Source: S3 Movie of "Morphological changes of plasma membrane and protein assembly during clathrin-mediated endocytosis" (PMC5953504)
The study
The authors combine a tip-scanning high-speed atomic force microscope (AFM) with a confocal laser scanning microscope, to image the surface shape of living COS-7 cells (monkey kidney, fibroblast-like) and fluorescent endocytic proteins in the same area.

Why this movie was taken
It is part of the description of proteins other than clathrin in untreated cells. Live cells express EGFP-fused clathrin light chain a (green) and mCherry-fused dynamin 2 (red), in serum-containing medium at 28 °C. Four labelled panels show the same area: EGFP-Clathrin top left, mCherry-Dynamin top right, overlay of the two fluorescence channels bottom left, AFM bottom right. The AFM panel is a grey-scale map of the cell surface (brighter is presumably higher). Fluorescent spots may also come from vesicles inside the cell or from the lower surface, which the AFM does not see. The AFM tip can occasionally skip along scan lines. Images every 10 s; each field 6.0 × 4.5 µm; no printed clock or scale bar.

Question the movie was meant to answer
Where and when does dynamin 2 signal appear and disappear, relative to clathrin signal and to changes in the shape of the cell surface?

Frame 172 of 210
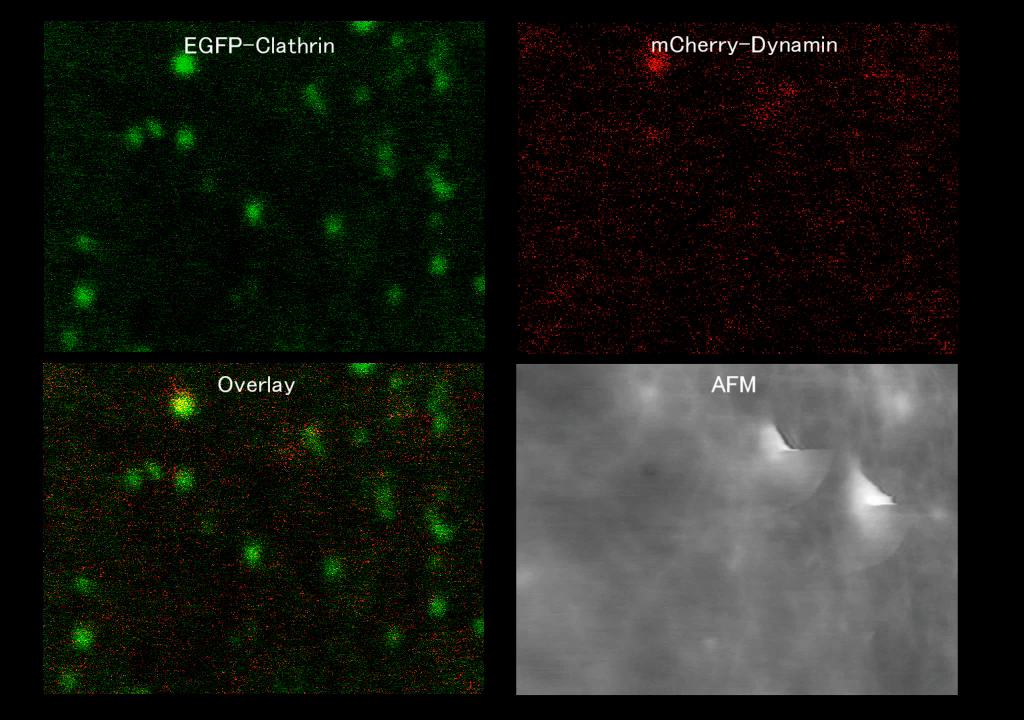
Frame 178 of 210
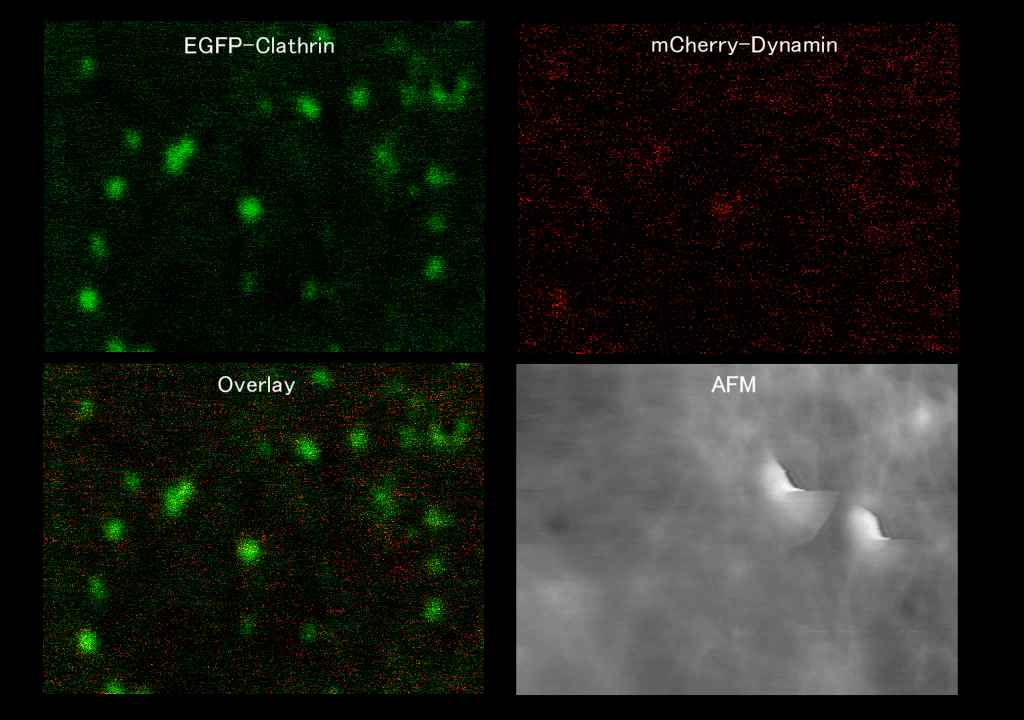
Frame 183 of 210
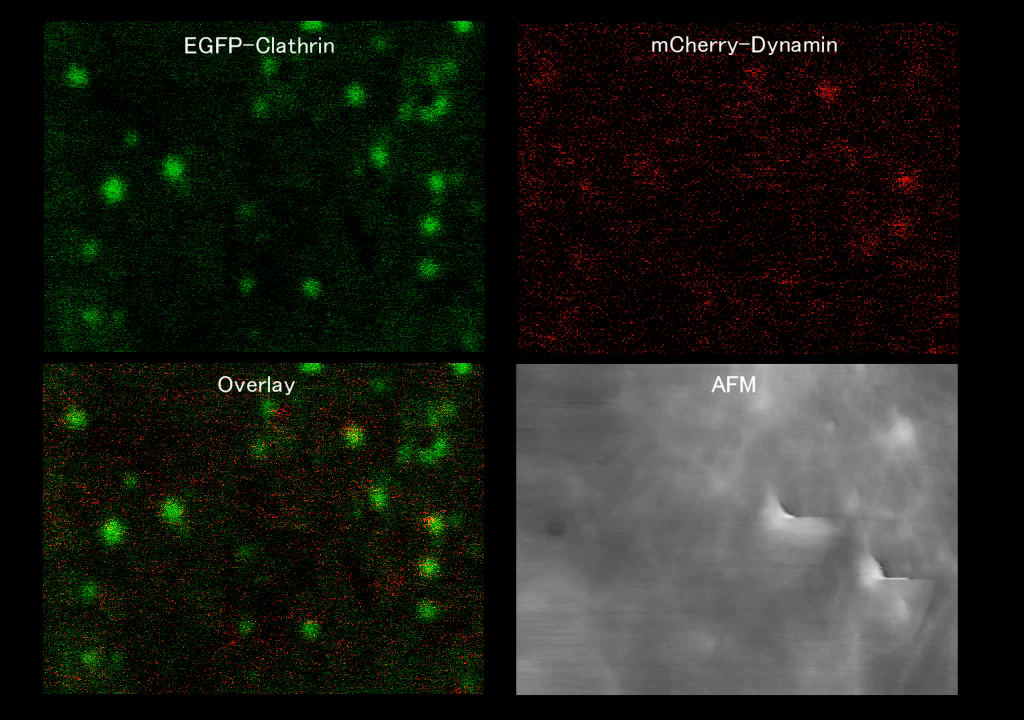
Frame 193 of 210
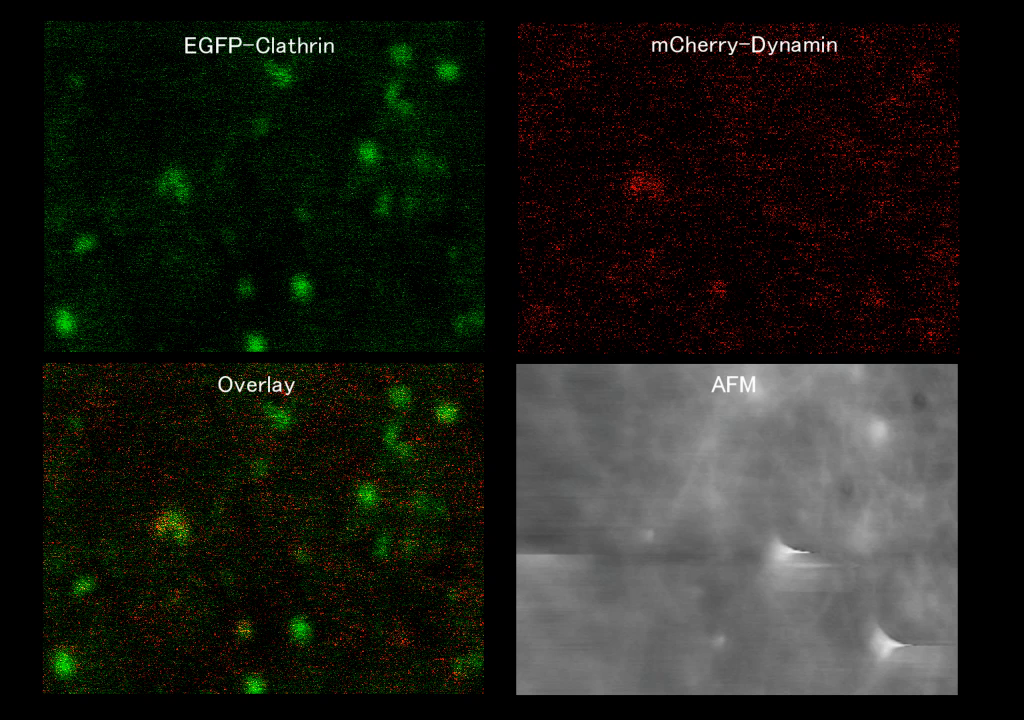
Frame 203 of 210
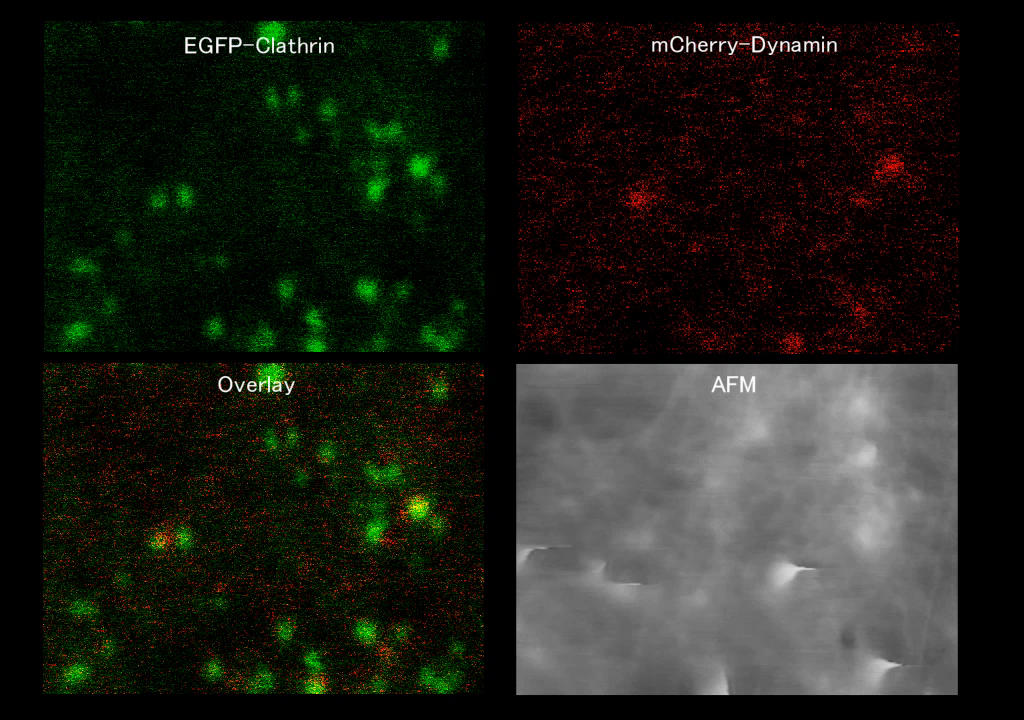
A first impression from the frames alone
A clathrin arc or ring follows a moving surface bump. Seen in frames: clathrin here forms an arc, briefly a ring, around a bright bump in the AFM map instead of a single diffraction-limited coat. By rough reading, bump and arc both shift toward the field centre by about half a micrometre between about frames 180 and 198, while single coats barely move. The arc also rearranges within 10-20 s. Established: standard pits form at depressions, and flat clathrin plaques are mostly described on adherent surfaces. Inference: clathrin may assemble around the base of a mobile dorsal protrusion, perhaps where membrane curves inward. A clathrin-bearing endosome pushing up the membrane from below is the main alternative.

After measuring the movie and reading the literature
Clathrin crescent moves together with a surface bump
In one event in one cell-imaging movie, a half-ring of clathrin and a bump on the cell surface travelled together for about four minutes, most likely because a partly clathrin-coated compartment inside the cell was pushing the membrane up, although no marker tested what that compartment is.

What remains untested comes first. No endosome marker, AP-2 label or z-section exists for this movie, so the nature of the structure is inferred, and the arc-bump pair is a single event.

What is seen is solid. From frame 174 to 200 a clathrin crescent with a dark centre lies against a rounded bump in the AFM map. Its crest diameter, 0.33-0.41 µm, is close to the bump's width, 0.35 µm. The bump moved 0.75 µm net; 25 of 25 tracked compact coats moved 0.40 µm or less, although 3 of 25 came near its speed. A ring tracker that did not use the AFM followed the bump over 20 frames with step correlations of 0.74 and 0.60 and a separation of 106 ± 36 nm. A trend inflates the higher position correlations, and the template fit was poor in 9 of 27 frames of a second registration. The ring is not concentric with the bump: its centre sits about 125 nm below the apex. Its closure near frame 182 is partly a compact coat that was later left behind.

I think the likeliest cause is an endosome-like organelle, clathrin-coated on one side, pushing the dorsal membrane up (about 0.7). The aligned centre is darker than the surroundings (14.6 vs 23), but single frames vary and alignment favours dark centres. Other movies show that such lifting can occur: among 19 tracked dark voids in S1 and S8, 7 had AFM contrast beyond the 95th percentile of random positions, and 3 (one in S1, two in S8) also had a centred bump that followed them, one over 1.55 µm. The other 12 showed no significant bump, and dark regions in S3 generally did not lie under bumps. S8 cells were treated with cytochalasin B. The voids are presumed organelles.

Clathrin at the base of a moving protrusion remains possible (about 0.13), as does a chance line-up of coats (about 0.12) or an artefact (about 0.05).

The nearest paper opened, PMC6062606, shows clathrin and HRS on endosomal microdomains. PMC4348644 shows moving vesicle-like features in COS-7 by AFM, without a clathrin channel. What is left as new is one live case combining the two views. Source Figs 1-3 and S7 Fig show compact spots over pits only; Fig 5 and S3 Fig were not opened. For the movie's purpose, the lesson is limited: in this event, clathrin beside a surface bump is probably not an endocytic pit.

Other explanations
1) Plasma-membrane clathrin at the base of a moving dorsal protrusion (first reader), about 0.13. For: arc beside the bump, co-motion, no z-information. Against: aligned dark centre, which a cytosol-filled protrusion should not give (weak, see above); 25 of 25 nearby compact coats did not travel as far; source Discussion cites earlier work finding COS-7 plaques at the basal, not apical, surface. 2) Several coats that chance to line up around a swelling, about 0.12. For: a compact spot completed the ring at about 182 then stayed behind; the template fit is poor in 9 of 27 frames; the bright sector shifts. Against: step correlations 0.74 and 0.60 from the unanchored tracker. 3) Drift, tip skipping, misregistration or tip autofluorescence, about 0.05. Against: neighbours do not share the movement; the bump is smooth and separate from the two skip-streaked structures; Fig 1 legend says probe autofluorescence was not detected in fast scanning. 4) Actin capping swelling, included in rival 1: paper's caps are 378 ± 62 nm wide, like this bump, but take 23 ± 13 s at one pit; this bump is tracked for about 260 s and travels. No actin label in this movie.

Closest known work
Nearest, PMC6062606 (opened at keywords): clathrin and HRS gather in waves on restricted microdomains of the endosome limiting membrane (HRS accumulation about 120 s). Same: partial clathrin coat on an endosome over minutes. Differs: human cell lines, fluorescence and EM, no surface topography. PMC4348644 (opened at keywords): long-tip HS-AFM of COS-7 showing pits, caps and, in a legend, moving 'vesicles'. Same: moving features on COS-7. Differs: no clathrin channel, identity not resolved. PMC10868400 (abstract only): clathrin/ESCRT-0 endosomal microdomains in Drosophila. What is left as new: one live case in which a clathrin crescent in fluorescence and a bump in AFM are seen moving together.

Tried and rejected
First ring tracker: usable only at 174-193; lost the arc afterwards, and its template score was negative in several frames inside that range, e.g. 180, 188, 190. Void detector on S3: no association with bumps (0.54 vs 0.18), so it neither finds the arc nor supports the reading there. Mean AFM around 291 compact coats showed no clear pit, so registration rests on 83 deep minima inside a window, an approximate check. Red (dynamin) ring about 25-27 vs 20 outside, weak and not interpreted. Bump height not given: grey values uncalibrated. Not run: a time-shift null for the S3 co-motion, an arc detector in the other movies, void tracking in S2 and S9.

